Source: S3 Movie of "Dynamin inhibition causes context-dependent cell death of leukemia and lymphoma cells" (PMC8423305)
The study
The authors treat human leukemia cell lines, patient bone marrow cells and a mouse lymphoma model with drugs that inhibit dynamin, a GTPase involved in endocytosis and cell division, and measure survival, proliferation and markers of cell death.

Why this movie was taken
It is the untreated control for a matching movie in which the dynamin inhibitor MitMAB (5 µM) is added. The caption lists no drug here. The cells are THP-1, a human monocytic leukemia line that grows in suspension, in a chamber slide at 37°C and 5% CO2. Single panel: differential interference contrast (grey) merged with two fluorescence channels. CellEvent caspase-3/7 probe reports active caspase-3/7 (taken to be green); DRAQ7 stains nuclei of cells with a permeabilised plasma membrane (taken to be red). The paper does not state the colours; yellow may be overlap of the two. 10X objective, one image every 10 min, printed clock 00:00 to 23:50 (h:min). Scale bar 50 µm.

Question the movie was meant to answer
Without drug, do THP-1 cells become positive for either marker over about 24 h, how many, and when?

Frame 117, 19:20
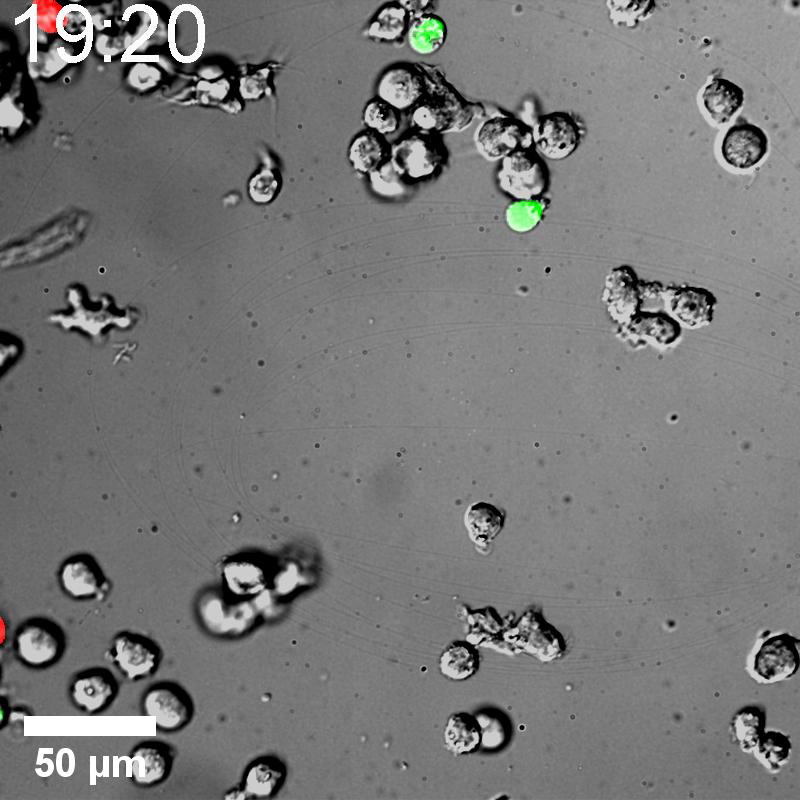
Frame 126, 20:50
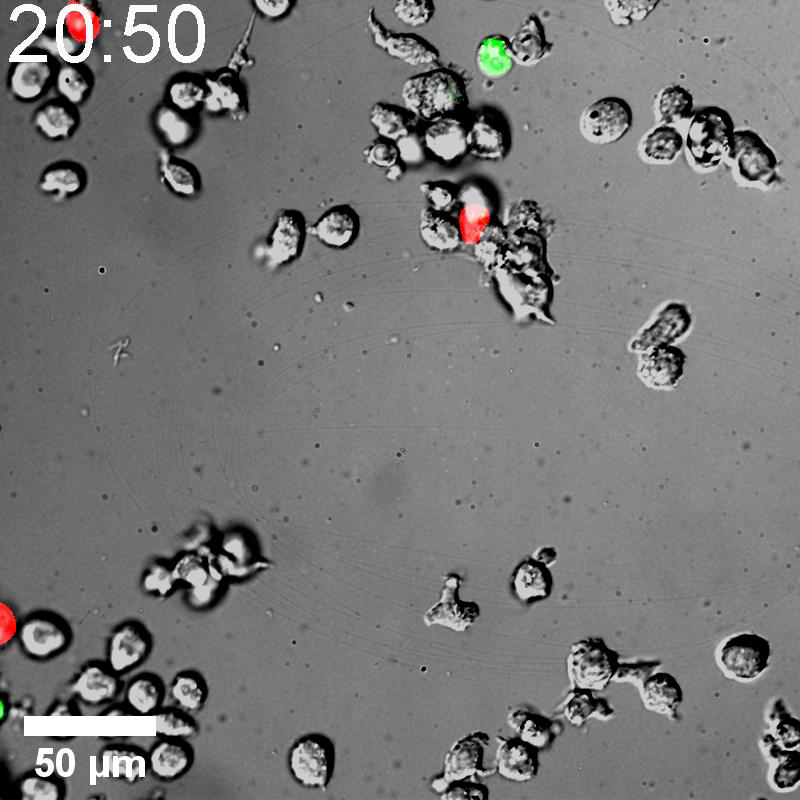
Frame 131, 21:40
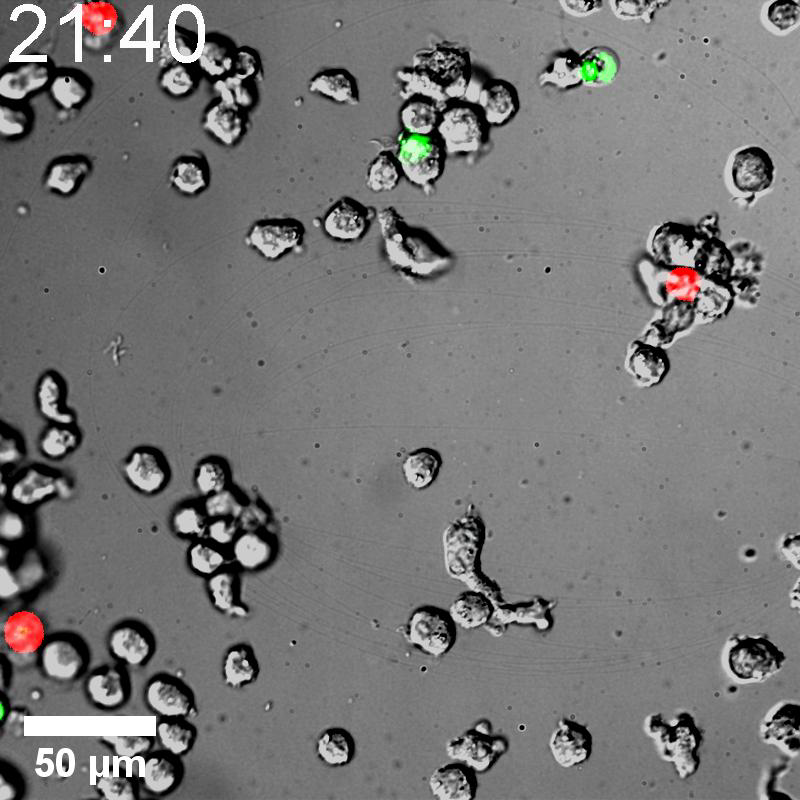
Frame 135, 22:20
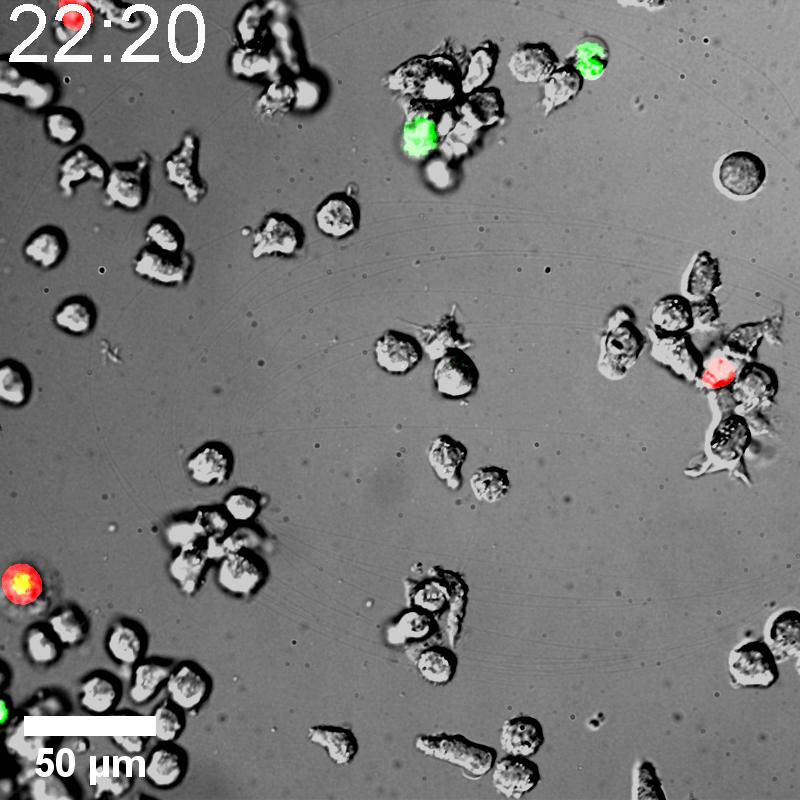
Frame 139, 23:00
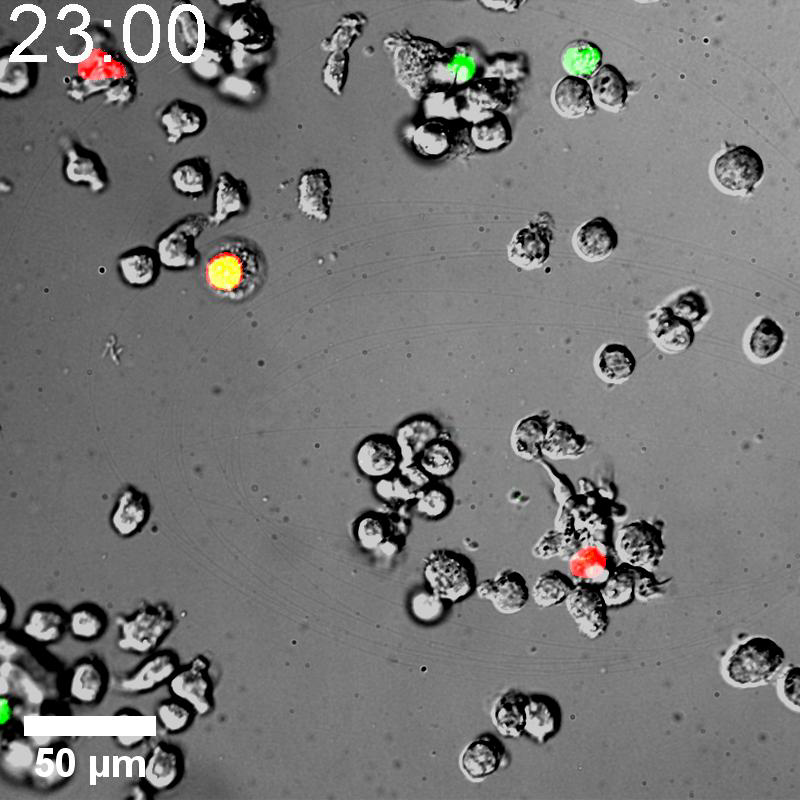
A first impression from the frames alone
Reversed marker order: DRAQ7 in the nucleus first, CellEvent signal later, in two separate corpses. Classic apoptosis should give caspase-3/7 signal first and DRAQ7 later. Frames show the opposite in the two best-followed corpses. The marginal one is DRAQ7-positive from 19:20, gains a small caspase core by 21:00, and a double-positive body there has a larger core at 22:20 and nearly nuclear-wide signal by 23:00. The ringed one is essentially DRAQ7-only from 19:30, shows weak caspase signal at 21:10-21:20 and clearer signal from 23:10. No caspase-positive cell in view is ever seen to gain DRAQ7. Inference: after lysis, CellEvent may enter freely and be cleaved by residual caspase; exposed DNA may collect dye freed by other dying cells; or membrane rupture may truly precede caspase activation. If so, a double-positive cell does not prove apoptosis came first, which matters for scoring the MitMAB movie. Identity gaps (21:50-22:10) and focus changes limit confidence.

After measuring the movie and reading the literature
Reversed death-marker order not established; focus confounds it
Two dead leukemia cells seem to show the dead-cell dye before the caspase signal, but one was cut off by the image edge and loses its caspase colour when it goes out of focus, and the other flickers, so neither shows that death came before caspase activity.

An apoptotic cell normally activates caspase-3/7 while its membrane is tight and leaks later, so CellEvent (green) should precede DRAQ7 (red). The first reader saw the reverse in two corpses of untreated THP-1 cells. Raw channels and z-stacks, which the claim needs, are not available. A late green rise is in the pixels of both bodies; a secure DRAQ7-first sequence is in neither (0 of 2).

In the first corpse only a red edge is inside the picture from 19:20 to 20:50. Its fitted centre lies at least 8 px beyond the border until frame 126, and green appears in frame 127 as the centre arrives. A core of the size then seen would have shown nothing in most earlier frames and only a marginal sliver in frames 118 and 126. A full-size core, as seen later, would have shown and did not. Displayed green then falls to 44 px before rising to 942. In frame 143 the same corpse loses all green while its red disc swells from 1186 to 1832 px, and both revert in frame 144, while other bodies keep their green. So a double-positive corpse can look DRAQ7-only. That is one event in one body. A constant nucleus seen through two cutoffs with changing blur fits the series, but the model is flexible. Against it, green rises at constant red radius, and settled double-positive bodies rarely lose green (2 of 38 in S4, 0 of 2 in S2), without red swelling.

The second corpse shows weak green at 21:10-21:20, none for nine frames, then its strongest signal at 23:30-23:40 and less at 23:50. This fits a weak signal crossing a cutoff as living cells move the corpse, yet DIC detail did not track it. Late gain or carried-in caspase-positive material remains possible. Onset of death was seen in neither, so lysis before caspase activation is untested.

With MitMAB, near-stationary THP-1 bodies went green first in 24 of 42 two-colour tracks and red first in none, 18 unresolved; nearly all 24 look genuine by eye. Three followed red-only corpses gained no sustained green. The tracker cannot follow mobile bodies like the two in question.

The paper states the usual order for drug-treated cells. Its Fig 5B shows faint CellEvent in strongly DRAQ7-positive corpses. The nearest opened work reports simultaneous caspase activity and permeability in pyroptotic mouse macrophages.

Verdict: probably an edge, focus and cutoff artefact in one corpse, unresolved in the other. DRAQ7-only in this merged movie need not mean caspase-negative.

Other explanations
1) CellEvent enters and is cleaved, or freed dye binds, after lysis. For: late rise in B; the larger core later in A. Against: three followed red-only corpses gained no sustained green (S4 (40,38) about 7 h; S4 (119,96) about 4 h; S2 corner body from about 03:30 to 23:30 in sampled frames, with three weak patches of 24-81 px, green cells near the last). Defocus could hide green there too. About 15% for B, 10% for A.
2) True lysis before caspase-3/7 activation (primary necrosis, pyroptosis). Onset seen in 0 of 2: A enters already dead, B emerges from a cluster. Untested; about 5-8%.
3) Caspase-positive fragment overlapping, or engulfed with, B. The f143 tail is both red and green; no green outside red. About 15%.
4) Spectral bleed from DRAQ7: unlikely, as bright red bodies lack green.
5) Identity swap for A in f132-134: possible, not excluded.

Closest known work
Nearest opened: PMC7408007 (passages). In pyroptotic mouse macrophages the DEVDase rise coincides with propidium iodide uptake, in parallel with GSDMD permeabilisation. Same: caspase-3/7 activity need not precede permeability. Differs: toxin-triggered mouse cells, simultaneous rather than reversed, population curve.
PMC8423305 (source; passages): same probes and cells, usual order under drug; the S4 count agrees (24 to 0, 18 unresolved).
PMC6288192 (passages): apoptotic THP-1 and Jurkat proceed to secondary necrosis without GSDME; no CellEvent.
Abstracts only: PMC8951213 (THP-1 pyroptosis on poly-L-lysine; a lead), PMC6459836 and PMC5682879 (gasdermin pores, lysis kinetics).
What would be left as new is CellEvent gain in an already DRAQ7-positive corpse; five searches found no such paper, but this movie does not establish it.

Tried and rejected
My earlier statement that a core could not have been seen in any of f117-126: too strong, since f126 and f118 are marginal for a small core and would show a full-size one. Defocus loss as a general behaviour of double-positive bodies: not reproduced, 2 of 38 in S4 and 0 of 2 in S2, with red smaller during loss. Red radius alone as focus measure: fails, green 44, 413, 814 px at radius 21. DIC texture: contaminated by neighbours for A, no relation to green for B. Bright DIC hiding green in B: rejected, dark pixels give the same course. Separate green fragment next to B: none outside red mask. Main-movie tracking: no usable tracks, so its zero is not evidence.

